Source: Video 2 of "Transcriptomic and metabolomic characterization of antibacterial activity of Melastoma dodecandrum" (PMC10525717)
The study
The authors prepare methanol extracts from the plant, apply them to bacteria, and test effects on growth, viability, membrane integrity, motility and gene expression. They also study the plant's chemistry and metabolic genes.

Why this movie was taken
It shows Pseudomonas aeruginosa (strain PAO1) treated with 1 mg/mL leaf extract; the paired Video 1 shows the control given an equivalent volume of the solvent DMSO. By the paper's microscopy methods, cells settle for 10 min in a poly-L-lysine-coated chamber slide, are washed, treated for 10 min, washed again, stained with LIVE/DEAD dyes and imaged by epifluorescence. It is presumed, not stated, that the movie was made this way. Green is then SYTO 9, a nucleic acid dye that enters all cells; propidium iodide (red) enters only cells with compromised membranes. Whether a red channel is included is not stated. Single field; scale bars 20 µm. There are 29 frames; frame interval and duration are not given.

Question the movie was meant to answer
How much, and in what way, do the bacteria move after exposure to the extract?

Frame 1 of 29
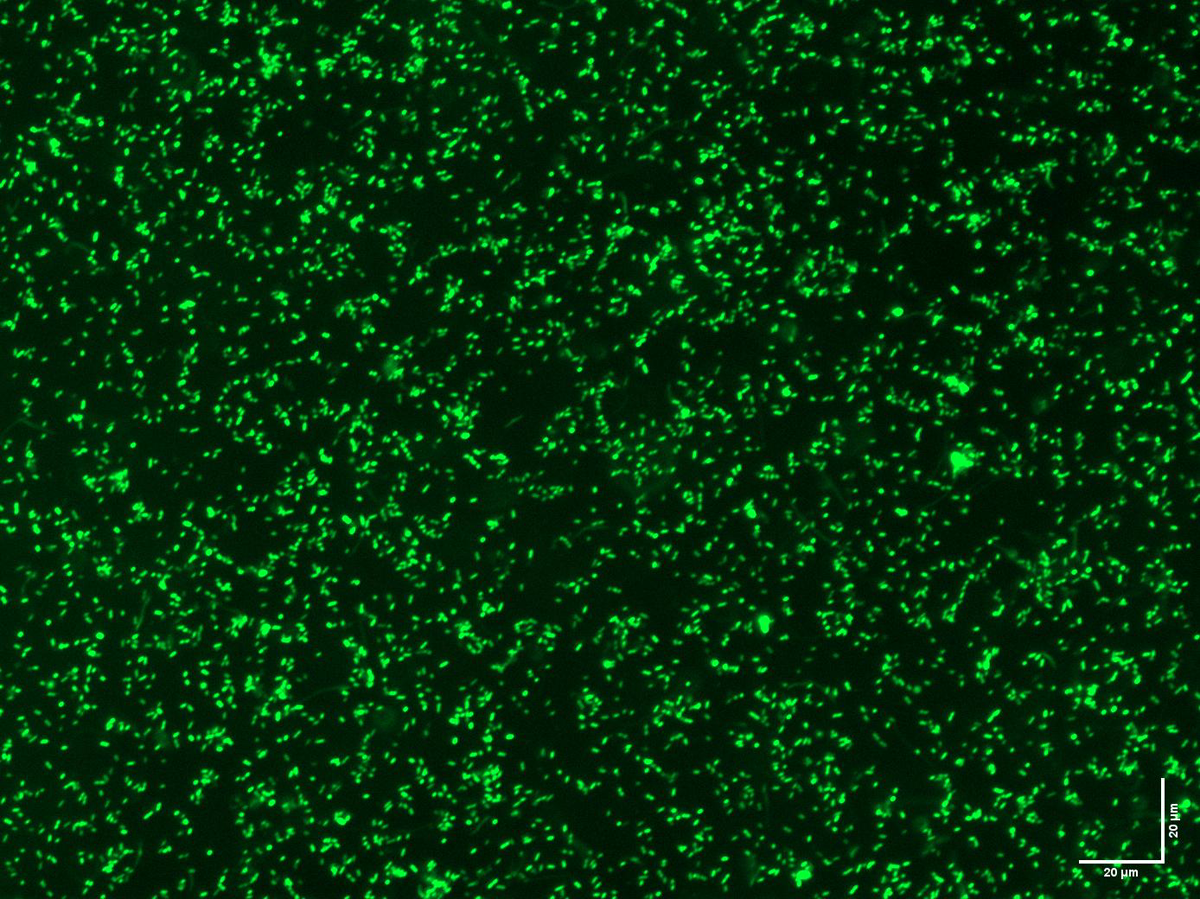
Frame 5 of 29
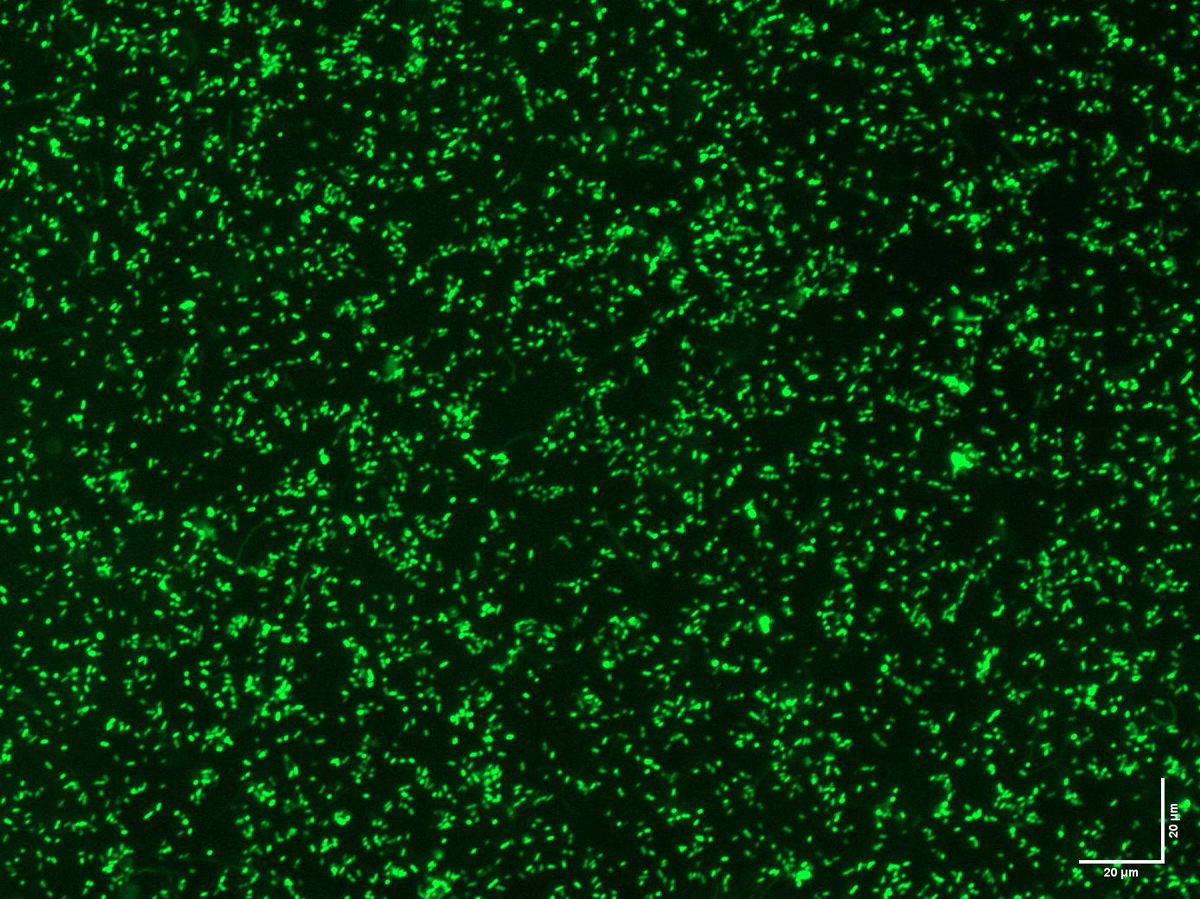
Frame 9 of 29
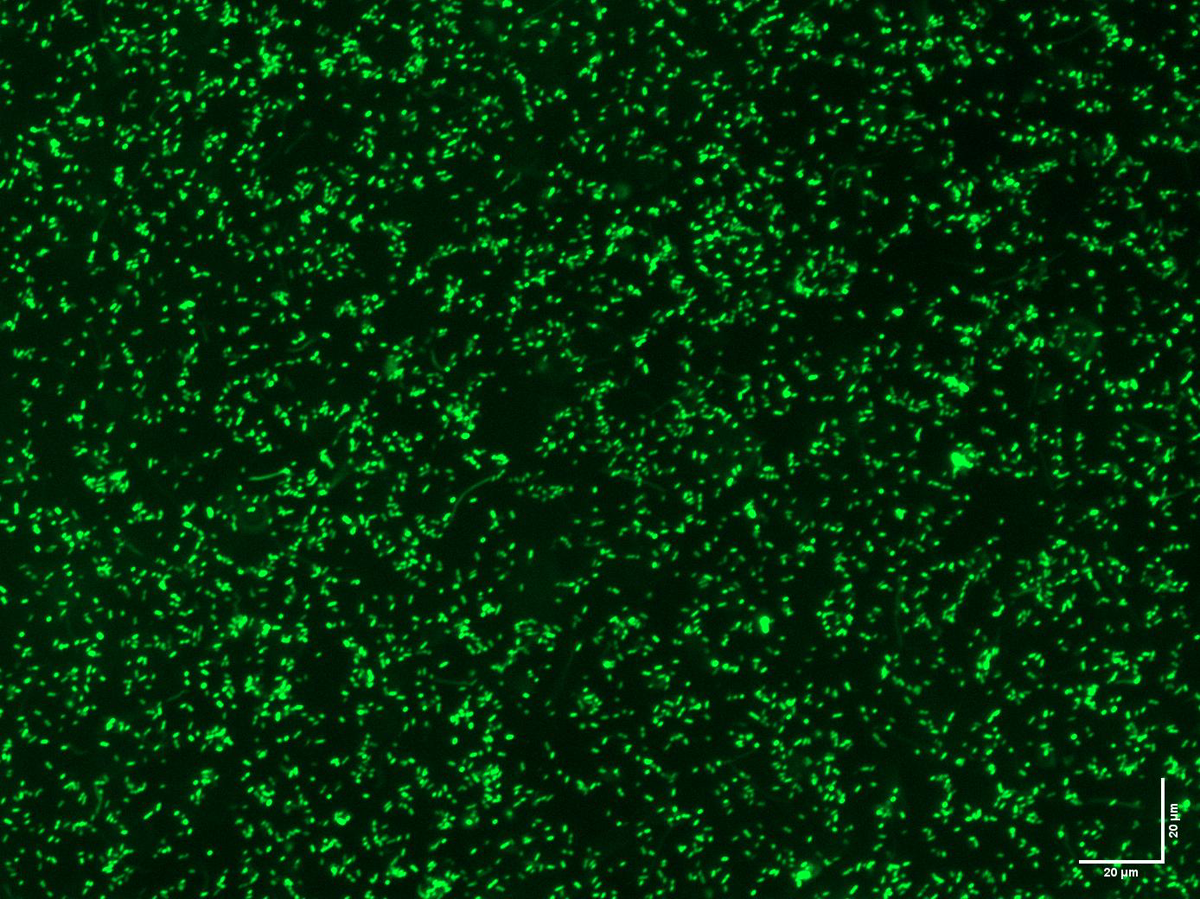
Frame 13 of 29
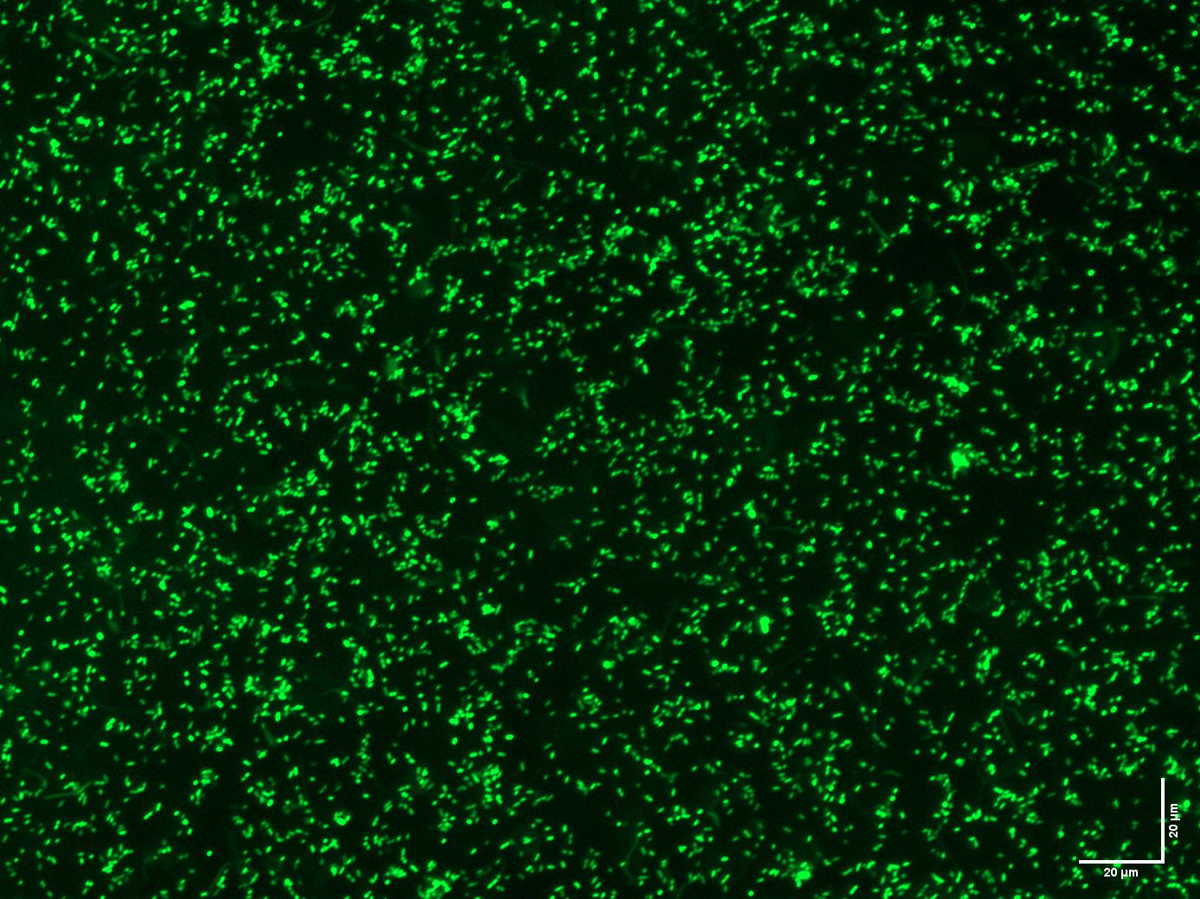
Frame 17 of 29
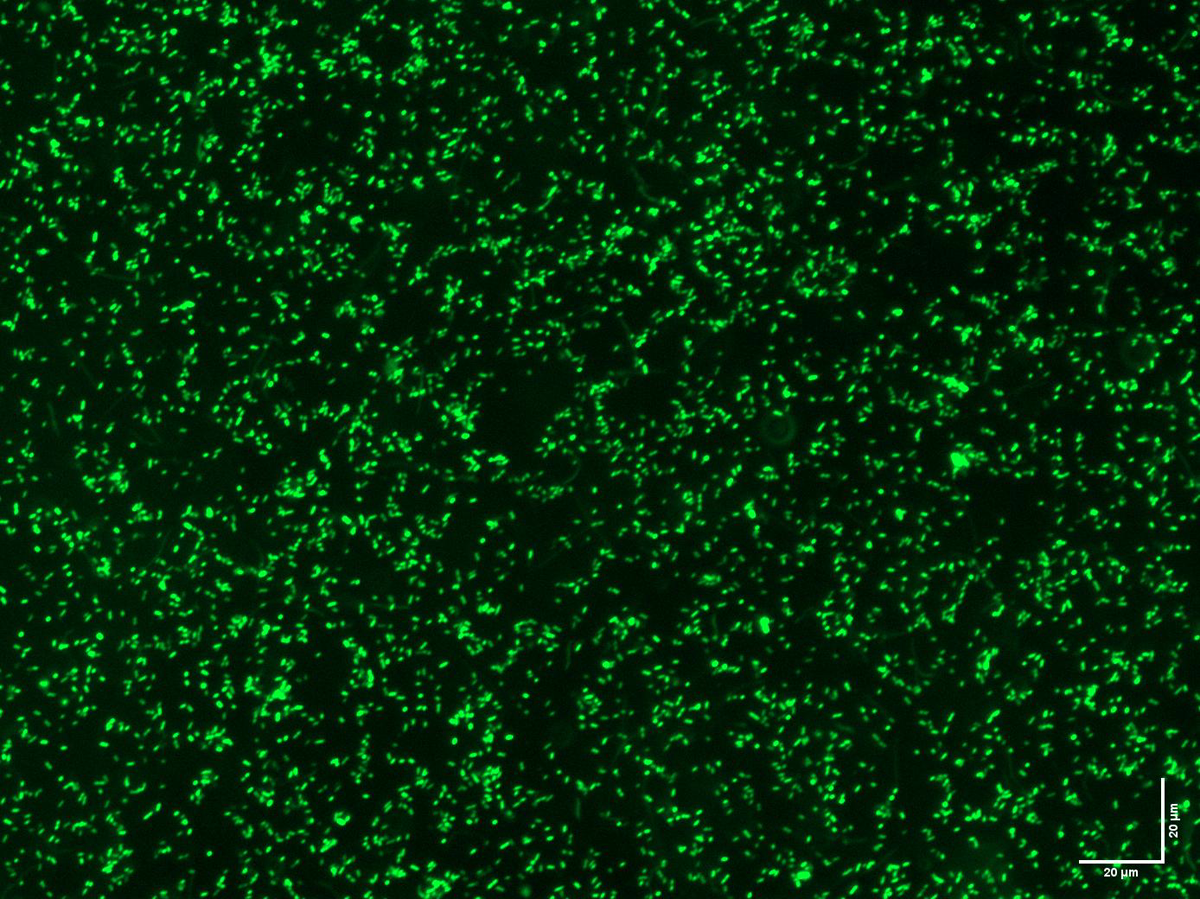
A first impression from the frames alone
After extract, cells form two motility groups: a large fixed group and a small swimming group whose supply does not decline. Seen: most rods keep their places and neighbours, while faint arcs several cell lengths long are replaced in every frame, in varied directions, from first frame to last. Notes: about 40-100 paths per frame here, against roughly 360-450 in the DMSO control. Inference: if the extract were steadily draining ion-motive force in every cell, paths should become fewer or shorter during the movie; neither is obvious. A threshold response, a less sensitive subpopulation, or cells that simply never touched the adhesive surface would fit better. The recording may be too short to show a decline, and the extract may already have been washed out.

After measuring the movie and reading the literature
A few bacteria keep swimming after plant extract
In one clip of bacteria treated with a plant extract, nearly all cells stay put and a few dozen per frame keep swimming without any fall in number, but the one untreated clip also holds a stuck group and a swimming group, so why some cells still swim is untested.

Untested first: no movie here can show why some cells still swim. There is one field per condition, no single-cell membrane signal, no bulk-fluid tracking and no frame interval.

What is seen. In the treated movie about 2,900 spots persist; 95% of 829 isolated ones are present in at least 25 of 29 frames. Against them, 31-75 curved streaks appear per frame, about 49 after subtracting chance detections. They turn over between frames and point in many directions, so they are swimmers, not drift.

Their supply does not fall. The net count slopes upward by 0.95 per frame (95% CI 0.55 to 1.36). Brightness-scaled synthetic streaks were recovered about equally early and late, and a linear 50% loss would have been caught in every simulation. Faint streaks are mostly missed. I do not call the rise biological: a second measure has no significant trend and focus drifts.

The interpretation is weaker. The control also holds two groups: about 905 persistent spots under hundreds of swimmers. The groups exist without extract; the proportion differs. Cells are stuck to poly-L-lysine and washed twice. A glued cell cannot swim even with a working motor, and 12% of the isolated 'fixed' cells jitter by more than a pixel, from motors or Brownian motion. Swimmers enter from outside the focal plane, so steady supply is expected under almost any model. Treatment ended before imaging, so the clip excludes only a fast loss.

Evidence against an extract effect in this field: Fig. 2A stills at 0.4% and 1.6% DMSO look mostly settled with few streaks, though at low resolution and higher dose. Agar plates support reduced swimming, but growth falls over similar doses, so they are not a clean motility test. Control paths may themselves shorten slightly, with an unreliable detector.

The paper reports reduced motility and suggests membrane effects; it does not count paths or mention residual swimmers. The nearest paper opened, PMC9973297, shows swimming and non-swimming E. coli coexisting after antibiotics; PMC9069135 shows heated Bacillus stuck below active swimmers. What is left as new is a count and its steadiness in one field. Adhesion plus sampling is the likeliest cause. A test would track free cells in bulk fluid with a membrane-potential dye and replicate solvent wells.

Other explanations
1. Single-cell heterogeneity (threshold response or less sensitive subpopulation), about 15%. FOR: plate-reader 'live' fraction is about 60% at 1 mg/mL, so damage may differ between cells; heterogeneous motive force is documented in E. coli (PMC9973297); isolated streaks are about as long as in control. AGAINST: no single-cell membrane readout; adhered cells are uninformative; the control also has two groups; the jitter histogram is single-peaked with a tail.
2. Graded loss of motive force in all cells, recording too short or damage at steady state after washing, about 10%. FOR: frame interval unknown; treatment ended before imaging; all-object streak length is shorter than control (about 31 vs 38-51 px). AGAINST: crowded control objects merge, and isolated streaks are nearly equal (24-26 vs about 25-26 px); exposure equality is not stated. A linear loss of 50% within the clip is excluded for detectable streaks.
3. Difference in washing, settling or density between wells with no extract effect in this field, about 10% alone. FOR: Fig. 2A stills at 0.4% and 1.6% DMSO, without extract, also show many discrete cells, few or no clouds and few streaks, unlike 0.1% DMSO; these are low-resolution and higher dose. AGAINST: agar plates.
4. Detector, bleaching or compression artefact for the treated movie: excluded for all but faint streaks by sign-flip and injection tests.

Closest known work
PMC10525717 (source, opened): same movies, reports reduced motility; does not describe the residual swimmers or their steadiness.
PMC9973297 (nearest; passages opened): E. coli after rifampicin then ampicillin; about 1 in 3 cells keep swimming, mean speed of motile cells not significantly changed except that ampicillin alone left none motile; read as coexisting high and low motive force. Same: swimming and non-swimming cells coexist after antimicrobial stress. Differs: organism, drug, hours-long exposure, tracked speeds, survival tests.
PMC9069135 (passages opened): heated B. subtilis, most cells immobilised on the surface while a fraction swims well above it. Same: fixed layer plus swimmers. Differs: stressor, species.
PMC11552363 (passages opened): PAO1 tracking, some cells stop after adhering, others rotate tethered; no extract.
PMC5767302 (passages opened): Camellia extract reduces PAO1 swimming and swarming on agar; no single-cell movie in the passages read.
PMC4320558, PMC4977528 (search abstracts only): cranberry proanthocyanidins and P. aeruginosa.
Left as new: only the count and steadiness of the residual swimmers in one extract-treated PAO1 field.

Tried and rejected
Control streak counts as an exact baseline: rejected, because the sign-flipped residual in the dense control finds as many objects (365-517) as the positive one (359-435), and injection recovery there is only 0.22-0.73. Short-lived spots and direct viewing were used instead.
Decline of control paths (threshold-5 length 48 to about 40 px; total length 19.7k to 14.9k): runs against reading 'no decline' as special to sensitivity, since untreated cells may decline. But isolated length falls only 25.9 to 24.6 px and bright area 0.36% per frame, with an unreliable detector. Not claimed.
Attachment exchange: first filter 86 arrivals and 91 departures, after an intensity check 41 and 24; montages show pivoting contaminates both. Not claimed as a rate.
Speed: not measurable without frame interval and exposure. Red channel: mean about 3 grey levels, tracks green, no usable propidium iodide signal.
A first report wrote the agar plates as independent motility proof; weakened after Fig. 1F showed growth loss at similar doses.

